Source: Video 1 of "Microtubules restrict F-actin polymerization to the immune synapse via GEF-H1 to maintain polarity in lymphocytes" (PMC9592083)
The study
The authors built a microfluidic chip to film mouse B lymphocytes meeting antigen-coated oil droplets, which stand in for antigen-presenting cells, and ask how the actin and microtubule cytoskeletons contribute to the contact between them (the immune synapse).

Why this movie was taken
It introduces the device. It is a single bright-field view of part of a chip containing an array of traps, intended to hold oil droplets and B cells loaded one after the other. In the described protocol, droplets are injected first and rinsed, one time point is taken without cells, and the inlet pressure is then raised to inject the cell suspension and later lowered. There is no fluorescent marker in this view. The cells are probably the mouse B lymphoma line IIA1.6, untreated; the caption does not state the cell type or the droplet coating. A clock in minutes is printed at top left, from 0.0 to 29.5 min in the usable frames. Scale bar 20 µm.

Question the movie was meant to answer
What happens at the traps and their droplets when cells are injected into the chip, and when?

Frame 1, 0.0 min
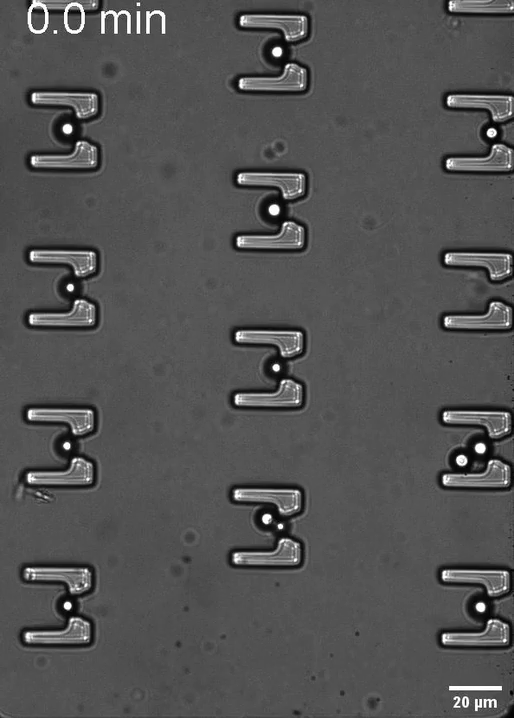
The system is a surrogate immune synapse waiting for its living half. In the body, a B lymphocyte meets antigen on the surface of another cell. Its B cell receptors bind and signal, actin remodels at the contact, and the microtubule-organising centre, with lysosomes, typically turns toward it, helping the cell extract and process antigen. Here an oil droplet stands in for the presenting cell. If antigen-coated, its fluid interface would let bound receptors and ligands move and gather laterally, as on a membrane.

Each pair of pillars forms a pocket with a wide mouth and a narrow rear gap. Medium probably enters at the mouth and drains through the gap, so the flow holds a droplet there and should later press a B cell against it, giving each contact a known place and start time.

At 0.0 min the chip holds antigen-presenting surrogates but no clearly recognisable B cells. Of 12 complete traps, nine hold one droplet, two hold a pair and one is empty. The droplets, roughly 10 µm across and so near lymphocyte size, stand out because oil refracts light strongly, giving a bright centre and dark rim. This fits the cell-free time point after rinsing; synapse formation has not visibly begun. Bright field will show arrival and contact, but not receptors or cytoskeleton.

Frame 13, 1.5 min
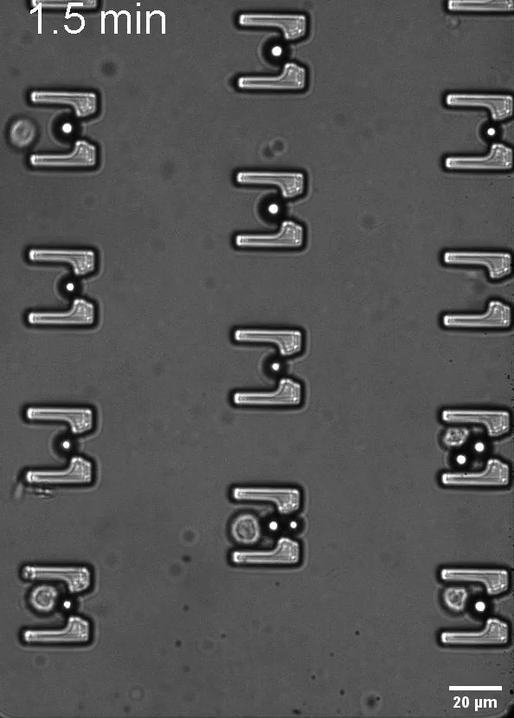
Cells are now being delivered to their surrogate partners. Between about 0.5 and 1.0 min, the flow strengthens enough to push the smaller droplet of the central pair into the rear gap and draw the larger one about 4 µm into line behind it, before any cell occupies that trap. This fits the rise in inlet pressure and supports flow from mouth to gap.

By 1.0 min, rounded, granular cells, presumably B lymphocytes, occupy two traps. By 1.5 min four traps hold one, each beside or touching a droplet, and a fifth cell lies just outside another mouth. The droplets probably leave enough leakage around them for the pockets to keep catching cells.

The first cell in the inlet-side corner trap moves about 5 µm sideways across its pocket between 1.0 and 1.5 min. Flow probably rolls it, so receptor bonds, if formed, have not fixed its position. It and the central cell are round, but the two outlet-side cells are angular, most of all the one wedged between a pillar and two droplets. Squeezing by the flow explains this better than synaptic spreading; early receptor signalling could have begun unseen.

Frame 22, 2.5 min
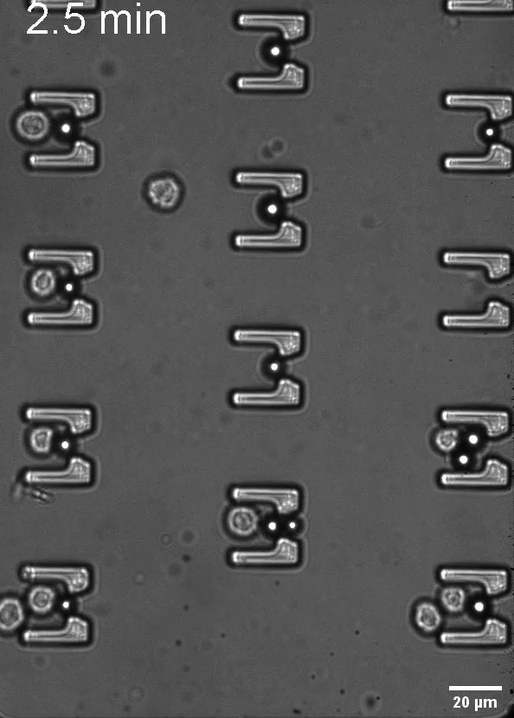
Cell loading speeds up, then the flow pressing on the pairs appears to ease. Between 1.5 and 2.0 min, three more traps on the inlet side catch a presumed B cell, bringing occupied traps to seven. A second cell arrives at each of the two corner traps and stops behind the first, away from the droplet, so only the inner cell is placed to form a synapse.

From 2.0 to 2.5 min all captured cells slip back toward the trap mouths, by about 0.4–2.5 µm. Even droplets without cells retreat by about 0.2 µm, so weaker flow, probably the planned drop in inlet pressure, explains this better than cell pulling. Adhesion does not yet visibly hold every pair firmly.

The largest response is in the outlet-side two-droplet trap. The wedged cell backs out about 2.5 µm and becomes rounder, while the droplet next to it moves about 4 µm toward the pillar the cell had pressed on. The two droplets keep their spacing near 8.8 µm, so they pivot while staying side by side. Release of squeezing accounts for all of this. An unattached cell shows that loading may not be over.

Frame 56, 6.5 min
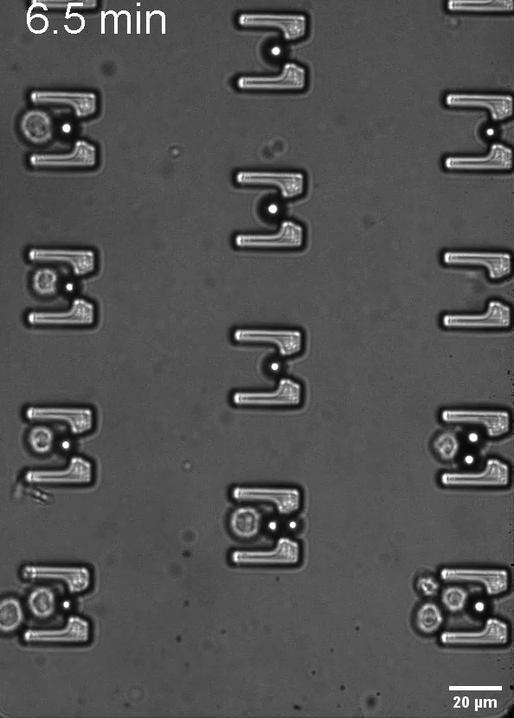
Loading has nearly stopped, so the seven captured pairs pass from delivery to sustained contact. The unattached cell has left the view by 3.0 min without filling a trap, and no further trap gains a cell. The one late arrival, by 4.0 min, is a small, coarsely granular body at the mouth of the outlet-side corner trap. It is perhaps a damaged or dying cell, and the inner cell separates it from the droplet.

Four first cells move about 0.5–1.2 µm closer to their droplets between 3.0 and 6.5 min, clearest in the uppermost inlet-side pair and the central trap. In the two-droplet trap, the pair finishes its pivot by 3.0 min as the second droplet moves about 2 µm further inward, and the cell gradually shifts about 2 µm sideways until it faces both. Gentle residual flow could explain this, though adhesion or actin-driven spreading could contribute. No cell clearly flattens over its droplet. In other B cells meeting antigen on presenting cells, phosphorylated Syk is found at receptor–antigen clusters within 3 min (PMC6591008), so signalling may be under way unseen.

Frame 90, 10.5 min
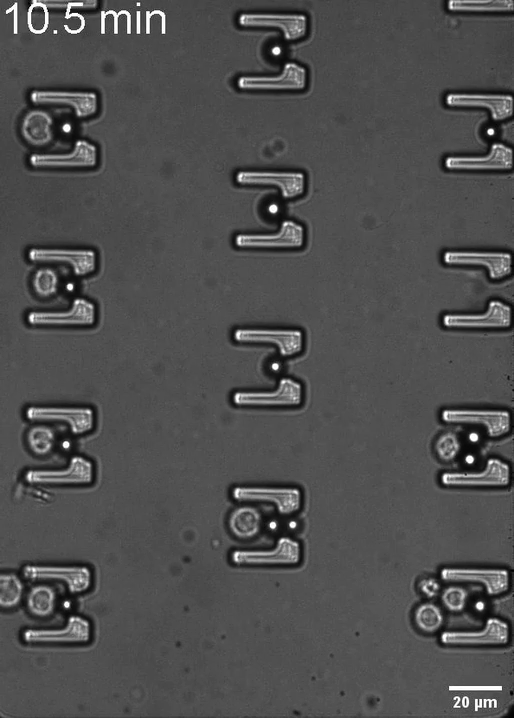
The seven captured pairs are now in sustained contact, with no new trap filled. A small body, well under cell size, appears near the empty trap at 8.5 min and is gone by 9.0 min without being caught, so some flow probably persists.

The clearest change involves a cell without its own droplet. The waiting second cell at the inlet-side corner trap first drifts about 3 µm from 6.5 to 7.5 min, then jumps about 7 µm across the mouth toward the other pillar by 8.0 min, and stays there. This fast step followed by rest suggests passive rolling in the flow rather than crawling. The inner cell shifts about 1.5 µm the same way in the same half-minute, while its droplet stays still. The two cells were therefore probably touching or moved by one disturbance, and the inner cell can still slide along its droplet. Confinement explains why it stays as well as receptor–antigen bonds would.

The other first cells stay within about a micrometre and remain rounded, without evident spreading; the uppermost inlet-side cell comes slightly closer to its droplet by 8.0 min. Any antigen gathering or microtubule reorientation would be hidden inside this nearly constant outline.

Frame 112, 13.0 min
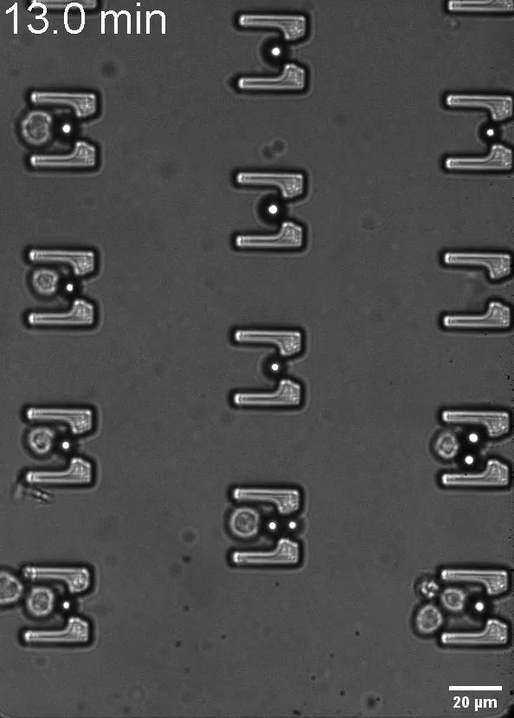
The seven pairs stay in sustained contact through 13.0 min, with no new capture, loss or change in droplet arrangement. Small bodies, well under cell size, appear briefly between traps near 11.5 and 12.5 min, and one beside the central two-droplet trap is gone by 11.0 min. Medium is therefore probably still flowing gently, yet it no longer dislodges the inner cells, which stay within about a micrometre of their places.

Subtle changes are confined to outlines. By 13.0 min the inner cell of the outlet-side corner trap and the waiting cell at the inlet-side corner look slightly less round. Weak cortical actin activity could do this, but so could rotation or a focus shift. Because the waiting cell has no droplet of its own, such changes cannot be read as synaptic spreading.

In other B cell work, antigen gathering and centrosome polarisation can be well advanced by this time after contact. This view neither confirms nor excludes them.

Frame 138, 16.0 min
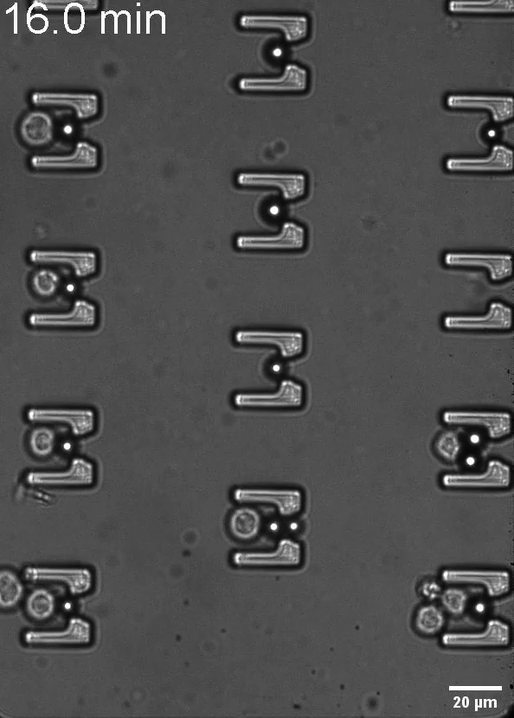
The captured pairs hold steady from 13.0 to 16.0 min: all seven first cells and their droplets stay together, with no new capture, loss or droplet rearrangement. The inner cell at the inlet-side corner settles only about 1 µm sideways along its droplet, within the range that passive settling could produce.

The inner cell of the outlet-side corner trap alternates between rounder and more angular outlines, and the cell facing the side-by-side droplets looks less round by 15.5–16.0 min. Because the angular shape comes and goes without the contact steadily widening, it fits small cortical actin fluctuations, or rotation and focus changes, better than progressive spreading over the droplet.

A faint small body appears beside an inlet-side trap at 16.0 min, so gentle flow probably continues. Stable pairing therefore shows that contact is maintained, but not whether adhesion, confinement or flow maintains it. Any antigen gathering or centrosome positioning remains unseen.

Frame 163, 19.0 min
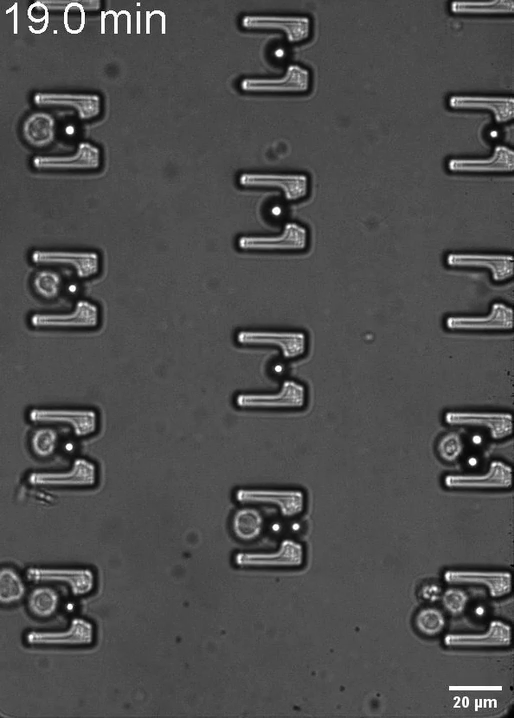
The seven pairs remain in sustained contact through 19.0 min, with no new capture, loss or exchange of partners. The slight shift shared by the whole array is stage drift, not cell movement.

The one distinct change is in the outlet-side corner trap, where the droplet moves about 1.4 µm between 18.5 and 19.0 min, diagonally toward the far pillar and the trap mouth, while its inner cell shifts less than a micrometre. That droplet is therefore not rigidly wedged in the gap. Movement back toward the mouth is not what steady flow pressing into the gap should produce. A small flow fluctuation could cause it, and a cortical push or pull from the cell is possible, but a single step cannot tell these apart.

That inner cell is rounder by 19.0 min, while the waiting cell at the inlet-side corner, which has no droplet of its own, looks more angular. Outlines thus still vary without steady widening over a droplet. Drifting small bodies suggest gentle flow continues, and any antigen gathering or centrosome polarisation remains unseen.

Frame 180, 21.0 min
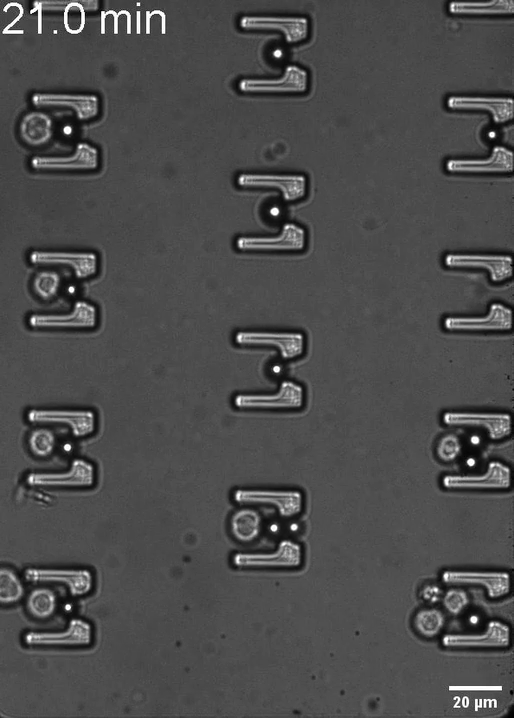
The outlet-side corner pair changes its geometry without separating. After a slight return at 19.5 min, its droplet slips about 3.7 µm by 20.0 min, roughly 3 µm toward the far pillar and 2 µm toward the trap mouth, then stays there through 21.0 min. The inner cell barely moves, and the centre-to-centre distance remains about 10.4 µm, so the droplet appears to swing around the cell's surface. The cell's flattest side turns to face the droplet's new position, which suggests that they still touch.

This extends the small step seen at 19.0 min. The move toward the mouth is not what steady flow into the gap should produce, so a push from the cell cortex or tethering by receptor-antigen bonds becomes more plausible. Still, the abrupt slip could be a passive release under changed local flow or squeezing between cell and pillar, and contact could persist without adhesion.

The other six pairs keep their arrangement, with no clear spreading, so this rearrangement belongs to one trap, not to a chip-wide pressure change. At the inlet-side corner, the waiting cell's visible part becomes triangular between 20.0 and 21.0 min, although it touches no droplet.

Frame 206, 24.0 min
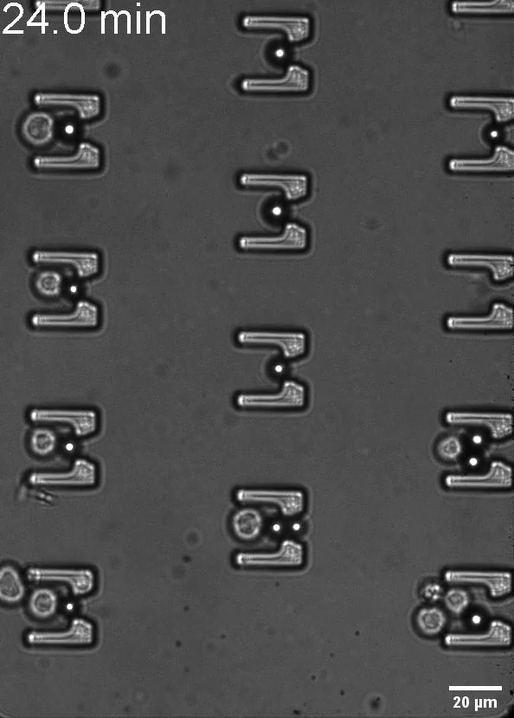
The seven pairs stay in sustained contact from 21.0 to 24.0 min, with no new capture or loss. In the outlet-side corner trap, the droplet keeps the position it reached soon after 20.0 min and its inner cell stays beside it. The slip thus ended at a new resting place, which favours passive release or a brief push over continuous pulling by the cell.

The clearest shape change is in the waiting cell at the inlet-side corner, which is partly outside the view. Its visible part was already triangular at 21.0 min, and its narrow end becomes more pointed toward 24.0 min. An outline that persists for more than three minutes while the cell stays in place could reflect cortical actin remodelling, though rotation or pressing against the pillar and inner cell could contribute. Because it touches no droplet, such deformation does not require droplet contact. The cell facing the side-by-side droplets becomes rounder by 24.0 min, which is the opposite of spreading over them.

Small bodies appear between traps at 22.0 and 23.5 min, so gentle flow probably persists. Synaptic signalling remains unseen.

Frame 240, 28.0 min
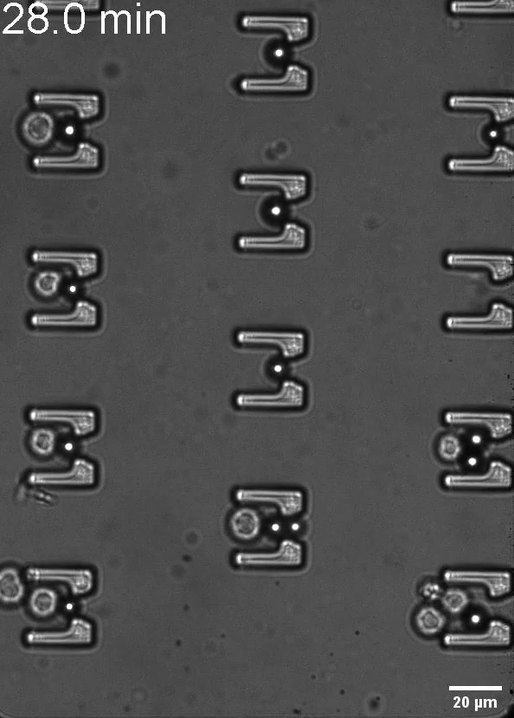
The seven pairs remain together through 28.0 min, about 25 minutes or more after capture, with no new capture, loss or partner exchange. The droplet in the outlet-side corner trap keeps its post-slip position, so that rearrangement has not resumed or reversed.

The cells still change shape without moving. The waiting cell at the inlet-side corner shifts between triangular and more rounded outlines, ending broader and less pointed than at 24.0 min. Its earlier deformation was therefore not a fixed imprint of its neighbours. Recurrent cortical actin activity is a plausible cause, though slow rotation could contribute. Above it, the first cells of the two middle inlet-side traps look more angular at times, but neither steadily widens its contact or engulfs its droplet.

Small bodies cross the open channel at 24.5, 25.0 and 26.5 min without being caught, so flow probably persists. Long-lasting pairing may include mature synapses, but bright field cannot distinguish these from cells simply held against droplets.

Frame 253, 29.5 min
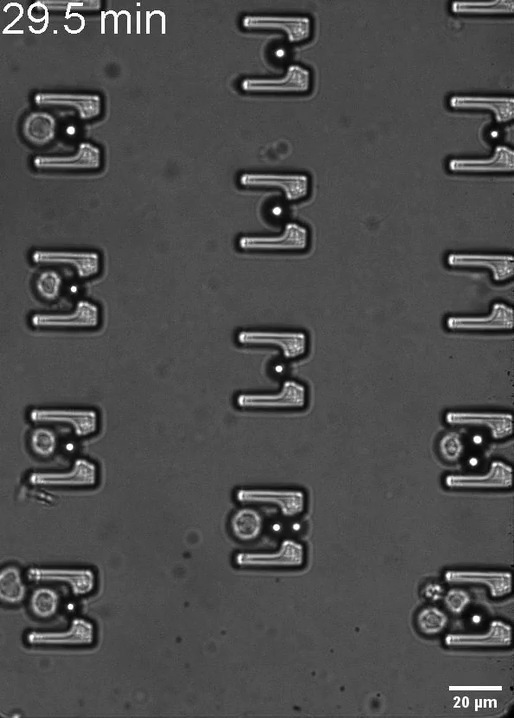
The seven pairs hold through 29.5 min, the end of the usable record, with no new capture, loss or droplet rearrangement. A small body in the open channel at 28.5 min is gone by 29.0 min, so weak flow probably persists.

Only cell outlines change. From 28.5 min the first cell facing the side-by-side droplets becomes narrower again, returning to the slightly elongated form it had through much of the movie. The waiting cell at the inlet-side corner, seen only in part, turns more pear-shaped, with a shallow notch. Cortical actin activity probably contributes, though slow rotation could too. Since the waiting cell touches no droplet and neither cell widens a contact, these changes do not indicate synaptic spreading.

Over the movie, cells filled seven of the 12 complete traps within about 2 min; four others kept a droplet without a cell, and one stayed empty. Cells did not draw steadily closer to their droplets: five of the six cells pressed against a single droplet end about 0.3–0.9 µm farther from it than at 6–8 min. The chip thus gives each synapse a known place and start time. Whether antigen gathered or the centrosome polarised requires fluorescent markers.

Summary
Pillar traps hold oil droplets as surrogate antigen-presenting cells, and flow then presses presumed B lymphocytes against them, giving each potential synapse a known place and start time. At 0.0 min, 11 of 12 complete traps held one or two droplets, with no clearly recognisable cells. Flow strengthened between 0.5 and 1.0 min, and traps holding cells rose from two at 1.0 min to four at 1.5 and seven at 2.0. From 2.0 to 2.5 min the cells slipped 0.4–2.5 µm back toward the trap mouths, which fits a pressure drop. Four first cells then settled about 0.5–1.2 µm closer by 6.5 min, but most later drifted slightly back.

All seven pairs lasted to 29.5 min. Cells stayed near their places and varied in outline, without clearly spreading over or engulfing a droplet. One droplet slipped around its cell between 19.5 and 20.0 min. In this study's fluorescence movies, cells stay rounded beside a coated droplet while antigen, signalling and the centrosome polarise toward it within minutes. Round outlines here therefore do not argue against synapse formation, but bright field cannot show it.

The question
The movie answers this partly. Delivery is clear: droplet-only traps at 0.0 min gain cells from 1.0 min, and seven are occupied by 2.0 min. Four other traps keep a droplet without a cell, and one stays empty. Existing droplets are retained, although incoming flow lines up the central pair by 1.0 min and the outlet-side pair pivots between 2.0 and 3.0 min as pressing eases. Extra cells wait behind the first at both corner traps, and a small body joins one by 4.0 min. The frames at 6.5, 16.0 and 29.5 min show lasting pairing. The pressure changes are inferred from movement, and adhesion, droplet coating and synapse formation cannot be judged.

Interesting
1. The outlet-side corner droplet shifts about 1.4 µm by 19.0 min, then swings 3.7 µm around its cell between 19.5 and 20.0 min, while centre-to-centre distance stays near 10.4 µm. A control cell in another movie of this study draws a droplet around its surface, but over several minutes; this jump took at most 30 s, so passive release is at least as plausible. Confidence is high in the movement and low in its cause. Faster imaging with an actin reporter, comparing coated and uncoated droplets, would test this.

2. The waiting cell at the inlet-side corner changes shape repeatedly without touching a droplet, suggesting cortical activity independent of droplet contact. Confidence is low to moderate, because the cell is partly outside the view and rotation or neighbour contact could contribute. Three-dimensional F-actin imaging with and without latrunculin would test it.

3. One cell faces two droplets from about 3.0 min to the end. Their spacing stays near 8.8 µm, so the cell neither parts them nor brings them together. If both carry antigen, its single centrosome might choose one, switch or sit between them. Confidence is high in the arrangement, but dual contact is only probable and any choice is speculative. Centrosome and antigen labelling, with equal or unequal antigen on the droplets, would test it.

